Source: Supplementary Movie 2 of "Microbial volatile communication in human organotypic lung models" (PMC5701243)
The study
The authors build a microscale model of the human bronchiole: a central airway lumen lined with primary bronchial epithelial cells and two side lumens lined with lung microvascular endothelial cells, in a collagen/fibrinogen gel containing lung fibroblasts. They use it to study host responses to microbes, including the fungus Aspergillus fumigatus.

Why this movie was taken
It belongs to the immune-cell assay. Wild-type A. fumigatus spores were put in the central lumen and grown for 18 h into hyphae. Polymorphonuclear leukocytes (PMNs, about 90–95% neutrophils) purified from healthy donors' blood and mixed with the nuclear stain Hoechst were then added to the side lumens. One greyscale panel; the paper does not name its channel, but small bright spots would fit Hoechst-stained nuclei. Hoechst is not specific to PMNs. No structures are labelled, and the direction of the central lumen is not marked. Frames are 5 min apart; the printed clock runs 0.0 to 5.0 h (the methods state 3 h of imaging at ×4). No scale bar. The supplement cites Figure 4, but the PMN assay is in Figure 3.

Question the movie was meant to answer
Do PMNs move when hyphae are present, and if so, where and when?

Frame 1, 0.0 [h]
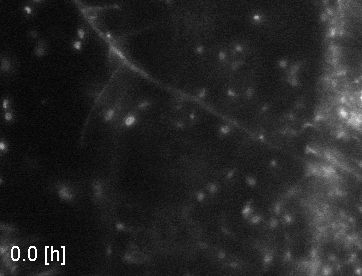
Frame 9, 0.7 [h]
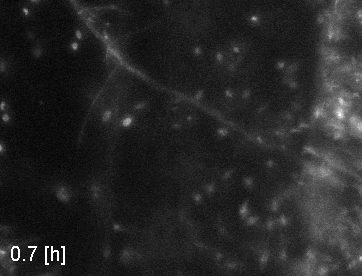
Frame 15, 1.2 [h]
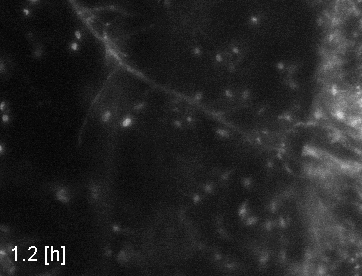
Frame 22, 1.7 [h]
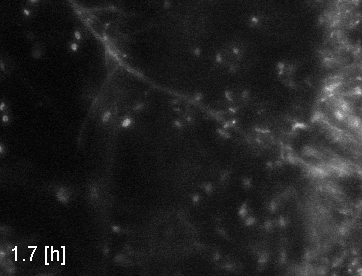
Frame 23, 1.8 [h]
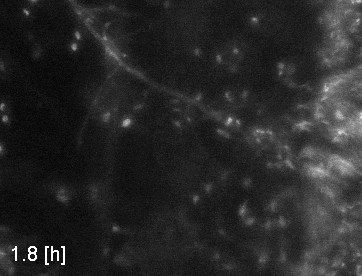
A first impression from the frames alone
The fungus may already have reached or entered the PMN lumen, with PMNs lining its branches as a fan of streaks. Seen: at 0.0 h the wall already has a dark notch at the filament's end. Diagonal streaks inside the crowded zone run in nearly the same direction as the filament. The fan starts as a few streaks below the notch and by about 3.0 h spreads to both sides of it, converging on the contact. Inference: the filament may continue into the lumen as a hyphal bundle, and the streaks could be PMNs or endothelial cells lined up along its branches. If so, PMNs first meet fungus inside their own compartment and the focal exit is a response to vascular invasion, not to a distant airway cue. A. fumigatus is known to invade vessels. Rivals are a wall folded under tension, cells spread along matrix fibres, and optical distortion. Fainter cross-banding farther along the wall means streaks alone are not specific.

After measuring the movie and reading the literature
Striped vessel wall where a hypha touches it
In one device, where a single fungal filament meets an artificial lung vessel in the image, the wall is notched and striped from the first frame and about half of the new bright spots on that side later appear nearby, but nothing shows that the stripes are fungus inside the vessel.

The tests that would settle this claim cannot be run on these files: there is no depth, no fungal or endothelial label, no fungus-free wall and no second device. All that follows is one contact in one device.

The filament is a hypha or hyphal bundle. It carries a tree of thin side branches and at least one extends and turns during the movie. The authors show this field in Fig. 3c and call the target fungal hyphae. In projection it meets the vessel wall from the first frame. It is the only one in the wide view that does; later hyphae elsewhere stop short.

The notch and streaks are also present at the first frame. The strongest streak tilts 27 degrees, the filament near the wall 30-32. The converging fan is weaker than described: a radial pattern fits better than one fixed angle at only two of six times, and in the wide view alignment at the first frame is no higher than elsewhere.

Movie 1 is the wide view of this same device, so it gives an internal control, not a repeat. New bright spots cluster near the contact: 47-67% of those on that side fall in 22% of its length, depending on threshold, against 14-21% on the far wall. There are not more spots just inside the wall there, so local crowding does not obviously explain it, though blur may hide some. Light builds up outside the wall in four of five contact rows, more than in any of 37 other rows. My first estimate that the wall itself bulged 20-34 pixels did not survive: only one of five rows clearly moved outward.

Hyphal entry is not shown. The filament fades before the wall, and its extension falls on a gap or a streak within a few pixels. Streaks are less stable than the hypha, but one control strip of PMN carpet was as stable as they were. Three planes were flattened, so overlap is not entry.

My reading, at about 55%, is a hypha meeting an altered, out-of-focus wall, with PMNs later gathering and leaving there. Hyphae within the lumen remain at about 20%; an unrelated fold or an optical effect share the rest. Cause is untested.

The paper says hyphae extend nearly to the vessels and plots only direction of migration. Vessel invasion by this fungus is well established, and crossing a cell bilayer takes about 16 h, so contact at 18 h is unsurprising. A depth-resolved stack with fungal and endothelial labels is needed.

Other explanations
(a) Hyphae inside the lumen with PMNs lined along branches (the reader's reading), about 20%. For: near-parallel direction, contact at 0 h, streaks longer than one cell, focal spots. Against: no traceable filament across the wall; streaks rearrange more than the outside hypha, though PMNs moving over a fixed hypha could also do that; three z-planes flattened, so overlap is not entry; no beaded rows of nuclei seen.
(b) Wall folded by matrix tension or fibroblasts before, and independent of, the hypha, about 15%. For: streaks already at 0 h, earlier state unseen. Against: the only sustained patch is at the only filament reaching this wall; with n = 1 this may be chance.
(c) Optical or processing effect (flattened planes, brightness correction, denoising), about 10%. For: blur. Against: local, evolves over hours, absent along the rest of the wall.
Noise is excluded: the same streak line is found in frames 1-4, 7-10 and 13-16.

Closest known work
Nearest: PMC5701243 (source, opened): same field, directed PMN migration to hyphae; left over are the hypha-wall contact in projection, the streaked patch and the clustering of new spots at one site, in one device.
PMC5261818 (opened): neutrophils meeting A. fumigatus hyphae in a chip, with branching after contact; no endothelial vessel in the passages read.
PMC4037227 (opened): epithelium/endothelium bilayer; says about 16 h to penetrate the barrier, so arrival by 18 h is plausible; no neutrophil exit or vessel imaging.
PMC9100814 (abstract only): endothelial CSF3 and neutrophils, names angioinvasion; no 3D vessel.
PMC11251947 (abstract only): neutrophil extravasation in response to infection, depending on collagen and endothelium; no hypha at the wall.
No search result described a streaked patch at a hypha-vessel contact.

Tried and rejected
Wall bulge: a check suggested 20-34 px outward; the all-row test supports it in 1 of 5 rows, so the claim is withdrawn and only the local brightening kept. 'Most' exits at the contact: narrowed to 47-67% depending on threshold. Ridge following lost the filament past x about 200, so its 7 deg slope and extension percentiles are discarded; windowed fits replaced it but fail in the last 35 px. Texture flow found none toward the contact (fan dx 0.00, -0.06, +0.02 px/frame) but had no moving positive control. Persistence alone does not separate fan from PMN carpet (one control strip 0.73 at 5 min). Radial fan failed at 4 of 6 times. Spot counts are automated, not tracks, and may include hyphal pixels. A check returned nothing and was rerun as checks. Literature searches 16, 17, 23, 24, 29-31, 33 (and 25 on mechanics) gave no direct match.

